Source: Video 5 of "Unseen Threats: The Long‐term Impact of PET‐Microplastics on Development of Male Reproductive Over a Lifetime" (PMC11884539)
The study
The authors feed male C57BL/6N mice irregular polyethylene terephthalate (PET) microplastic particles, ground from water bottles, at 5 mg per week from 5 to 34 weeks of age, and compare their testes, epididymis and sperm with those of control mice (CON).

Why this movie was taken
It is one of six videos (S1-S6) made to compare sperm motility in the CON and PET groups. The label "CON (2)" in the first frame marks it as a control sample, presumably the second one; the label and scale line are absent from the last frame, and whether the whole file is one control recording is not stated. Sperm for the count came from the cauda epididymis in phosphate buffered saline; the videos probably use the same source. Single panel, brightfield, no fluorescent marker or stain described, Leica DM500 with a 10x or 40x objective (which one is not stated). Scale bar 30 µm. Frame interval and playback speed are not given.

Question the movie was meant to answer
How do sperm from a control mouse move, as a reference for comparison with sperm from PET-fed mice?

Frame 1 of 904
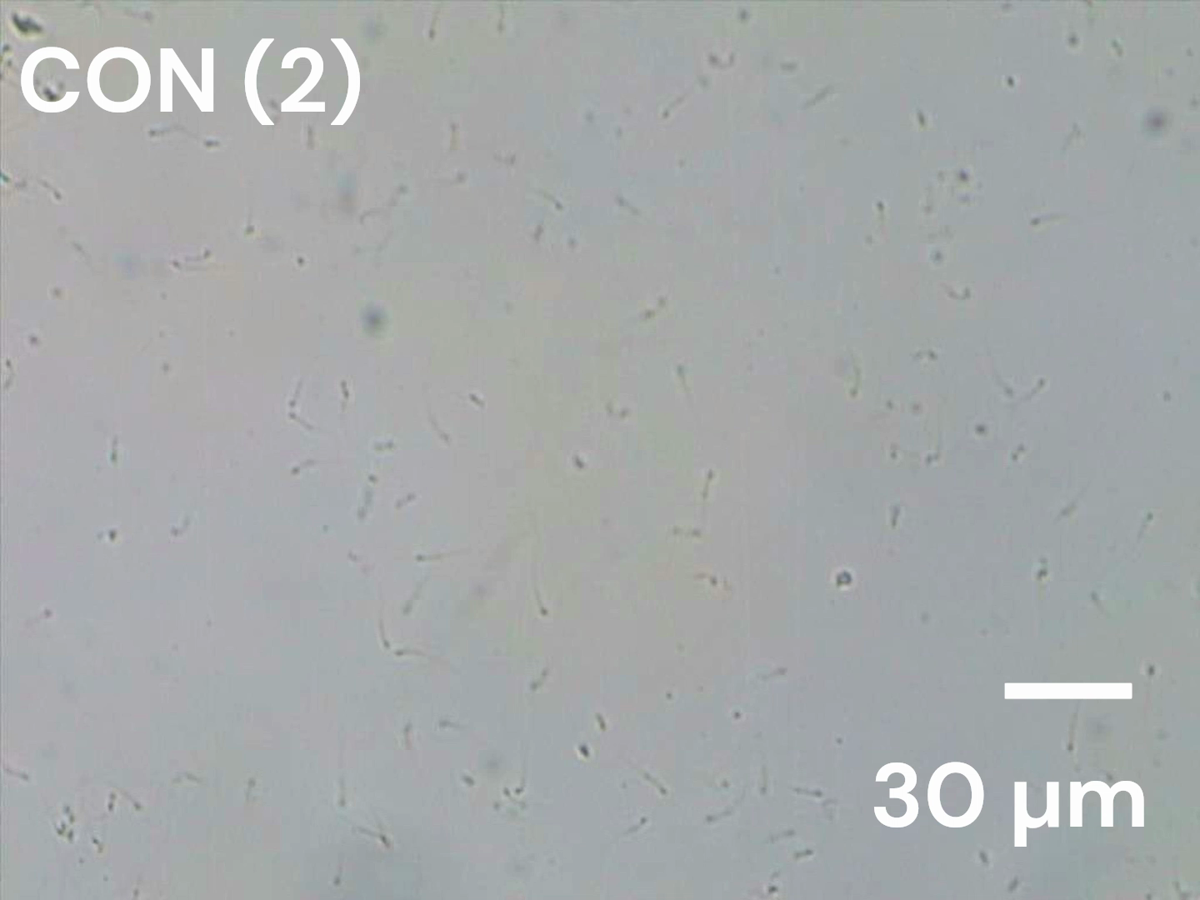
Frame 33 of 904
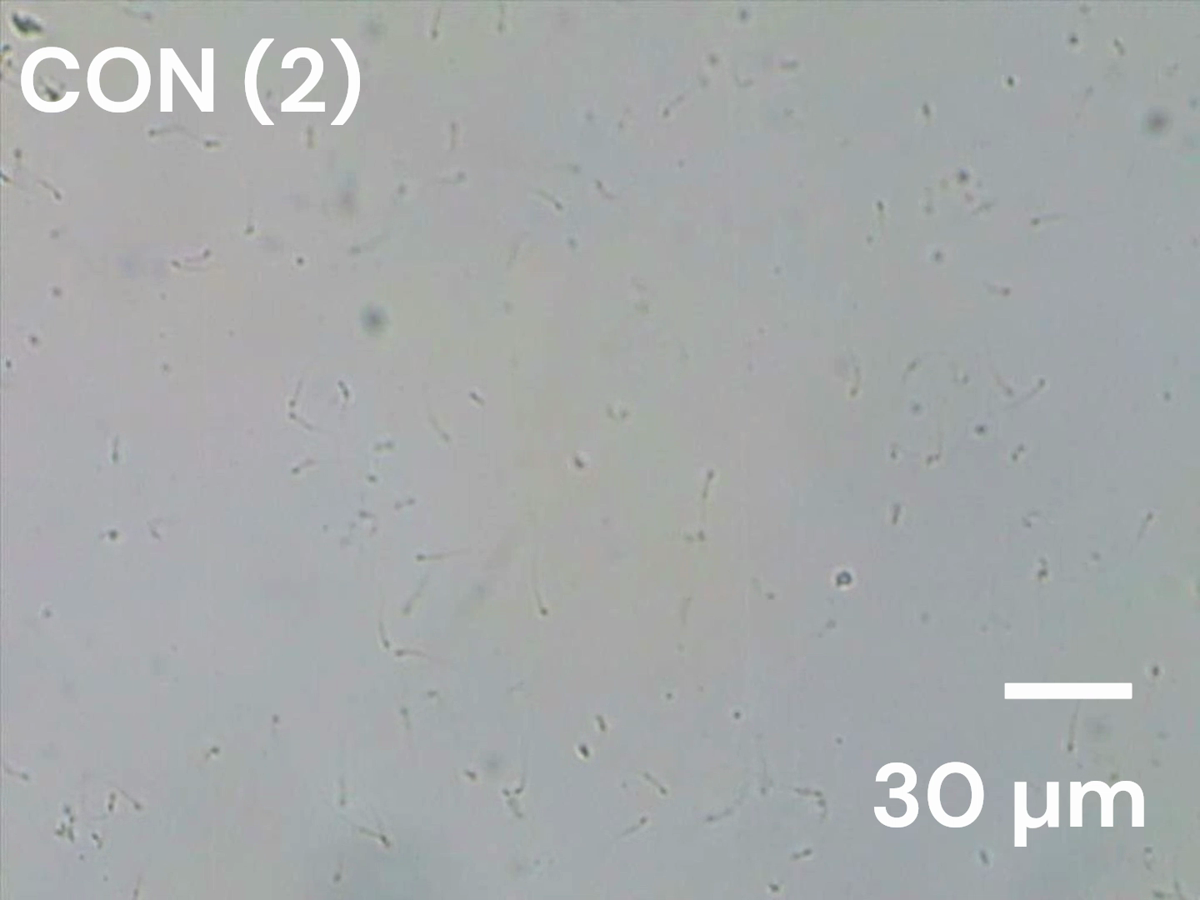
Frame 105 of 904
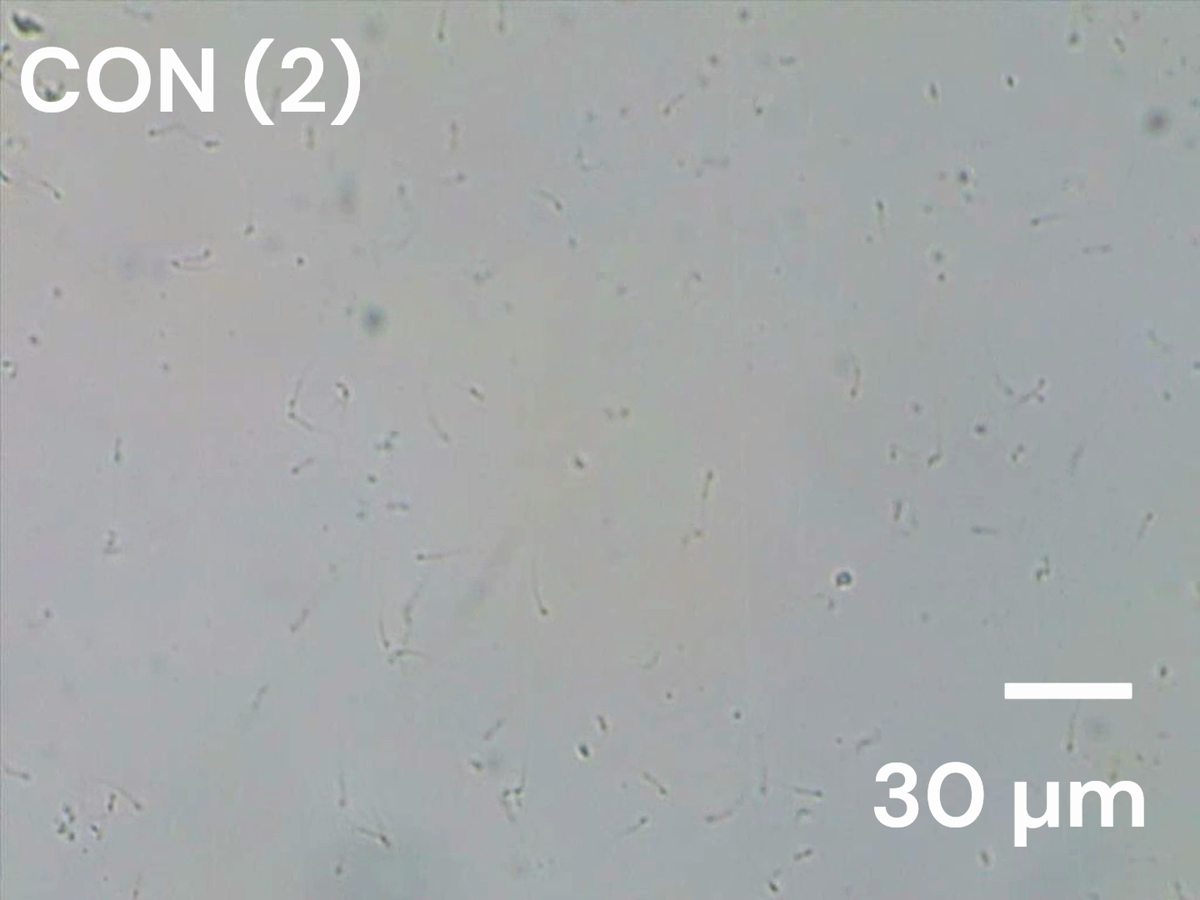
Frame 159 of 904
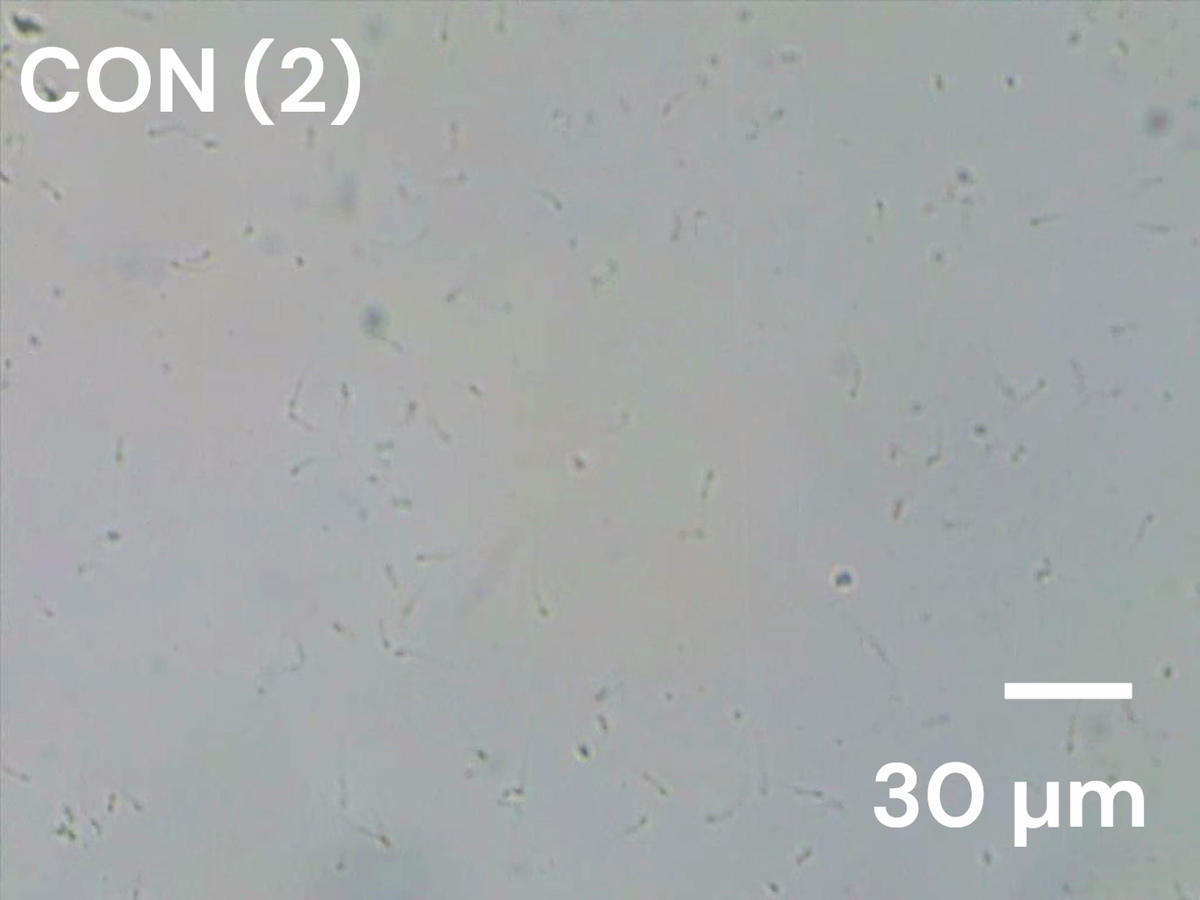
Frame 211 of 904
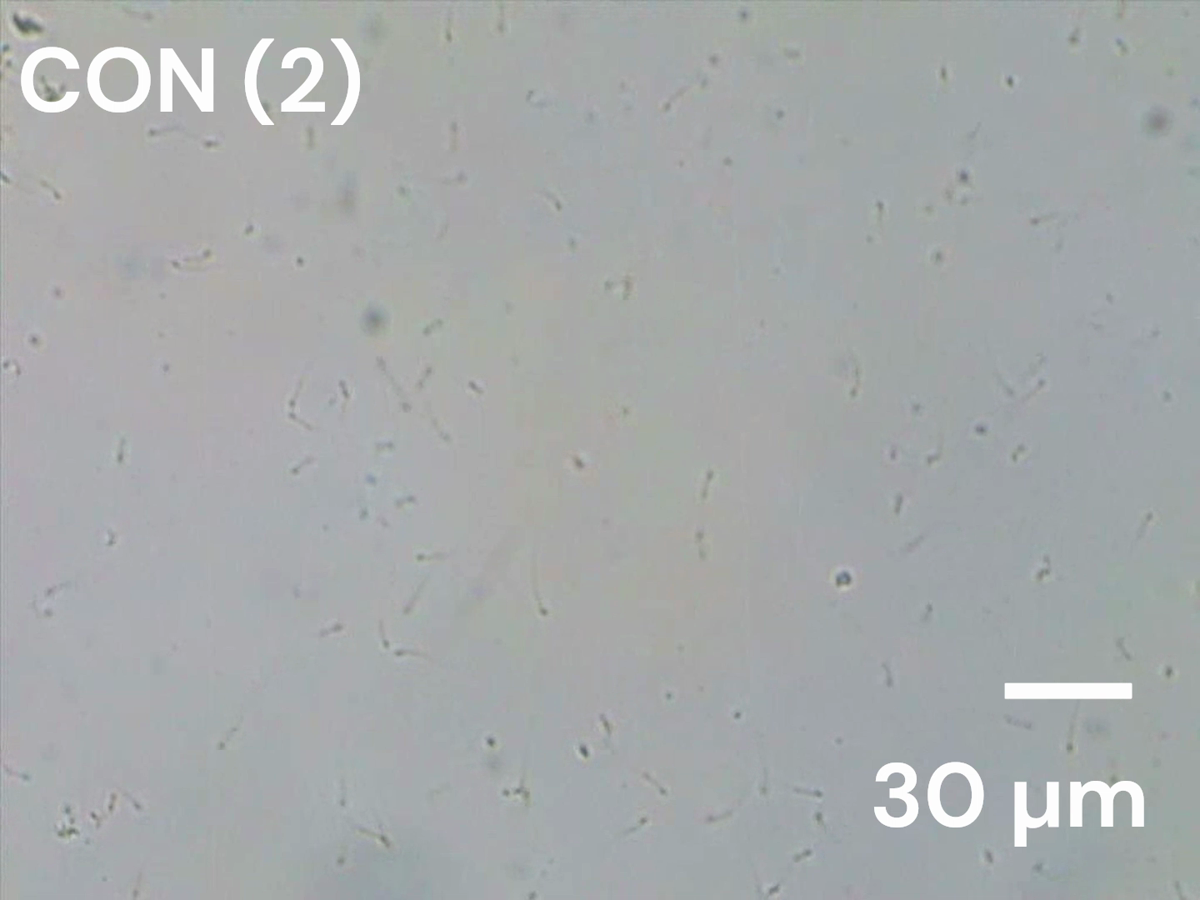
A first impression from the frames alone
Stiff sperm creep the same way, up the field, and may act as built-in flow markers. Seen: the short cell moves gradually upward and slightly right, by about three visible cell lengths over the movie. The slender cell keeps an almost straight outline and moves up by about three to four lengths after frame 211. The doublet rises by about one length between frames 211 and 619. None shows obvious beating. Their rates are similar within about a factor of two, and far below those of the free swimmers. Inference: these may be unattached, non-beating cells carried by a weak shared drift, which would separate 'immotile but free' from 'immotile and stuck' sperm without any stain. The alternative is very weak swimming with an invisible distal tail, and the slender cell's axis lies along its travel, which would suit that. The notes mention creeping cells but do not compare their directions.

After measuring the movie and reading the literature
Slow liquid drift carries loose sperm and specks
Most of the sperm that seem to creep up the picture are being carried by a slow current in the liquid, because tiny specks of debris move the same way and some of the sperm travel tail-first.

The first reader saw a few stiff sperm creeping up the field and guessed that they are loose cells carried by a weak current. The creeping is real and the guess is well supported, with one gap: I could not show that these cells do not beat. A pixel-variance beating measure failed on a visibly flexing cell, and there are no beads or viability stain.

After merging duplicate tracks, 30 distinct objects moved slowly by at least 25 px, and 26 of 30 went up and slightly right. Stage or video drift is excluded: of 143 tracks lasting the whole movie, 117 moved under 3 px. The reader's short cell rises about 75 px. The doublet rises about 45 px but only after about frame 211. The slender cell matches two candidates, both rising.

Carriage by liquid explains this better than feeble swimming. Tiny specks move the same way, 14 of 15, at speeds similar to the sperm-like bodies, 12 of 15. Two cells whose head and tail stub can both be seen travel tail-first. One cell turns by about 60 degrees without changing course much. Free swimmers, about ten times faster, are biased upward too. In two independent PET recordings slow objects again share a direction, a different one each time: 8 of 10 leftward and 12 of 12 down-left; a third gave too few.

The flow is not uniform. Four of 30 objects go elsewhere, speeds differ several-fold, some cells change speed, and the swimmers' bias is weakly directed and about twice the drift. Depth and brief wall contact may explain this; neither was tested, nor was the cause of the current.

The source paper says only that movement is decreased in the PET group; Figure 4 and the supplement give no motility measurement or drift correction in what I read. Carriage of non-motile sperm and debris by flow is known (PMC8443654), as is adding advection to swimming (PMC4031982). This is an ordinary effect and a caution: slow displacement alone should not be scored as motility.

A side result matters more for the source data. The files labelled CON(1), CON(2) and CON(3) show the same recording: all 452 decoded frames agree to within 0.38 grey levels, and motion correlates at 0.94-1.00. The control videos are therefore one recording, not three. Whether this was an upload mistake cannot be told from the files.

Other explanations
1. Very weak swimming with an invisible distal tail (about 3% as the main cause; not excluded as a small addition in single cells). For: cell 18's axis (~75 deg) lies along its travel and beating cannot be ruled out. Against: 14 of 15 specks go the same way, and cells 35 and 4 go tail-first.
2. Stage drift or video registration (under 1%): 117 of 143 full-length tracks moved <3 px; shift 0.5 px or less.
3. Rheotaxis, i.e. active turning against the flow: the specks and tail-first cells do not need it, and the swimmers' bias is with the drift, not against it. Not tested cell by cell.
4. Tracker or compression artefact: jumps at 299, 597 and 895 look like key frames; the displacement curves run on through 299 and 597, and the same kind of detector leaves fixed objects still.
5. Pull by tethered neighbours or tails: may explain some of the four exceptions; untested.

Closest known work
Nearest: PMC8443654 (opened by keyword): less motile or dead human sperm and debris are advected downstream while motile sperm turn upstream. Same: loose weakly or non-motile cells and debris go with the flow. Differs: imposed flow in a microchannel, human sperm.
PMC4031982 (opened by keyword): models sperm velocity as self-swimming plus advection by flow; human and bull sperm, imposed flow.
PMC12912684, PMC6882231, PMC10167330, PMC7692530, each opened by keyword: no use of immotile cells as flow markers in the passages found.
What is left as new: only that the effect occurs in these particular mouse videos. That slide drift is commonly checked or subtracted in sperm analysis is general knowledge; my searches did not find an open paper stating it.

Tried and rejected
Beating index: failed on its own positive control, not used. Tail-weathervane test: 41 fixed elongated objects, head-to-tail mean 100 deg, R 0.27, p about 0.05; 18 within 60 deg of the flow, 10 opposite; head ends assigned automatically; suggestive only, not used. Loop check: no strong match between distant times in the movie, highest correlation 0.53. The swimmer bias could not be measured in the PET movies (0-1 fast tracks each). Frame 903 is a different field, matching none of the sampled frames of the six files, and was excluded. The segment count of 40 was replaced by 30 distinct objects.

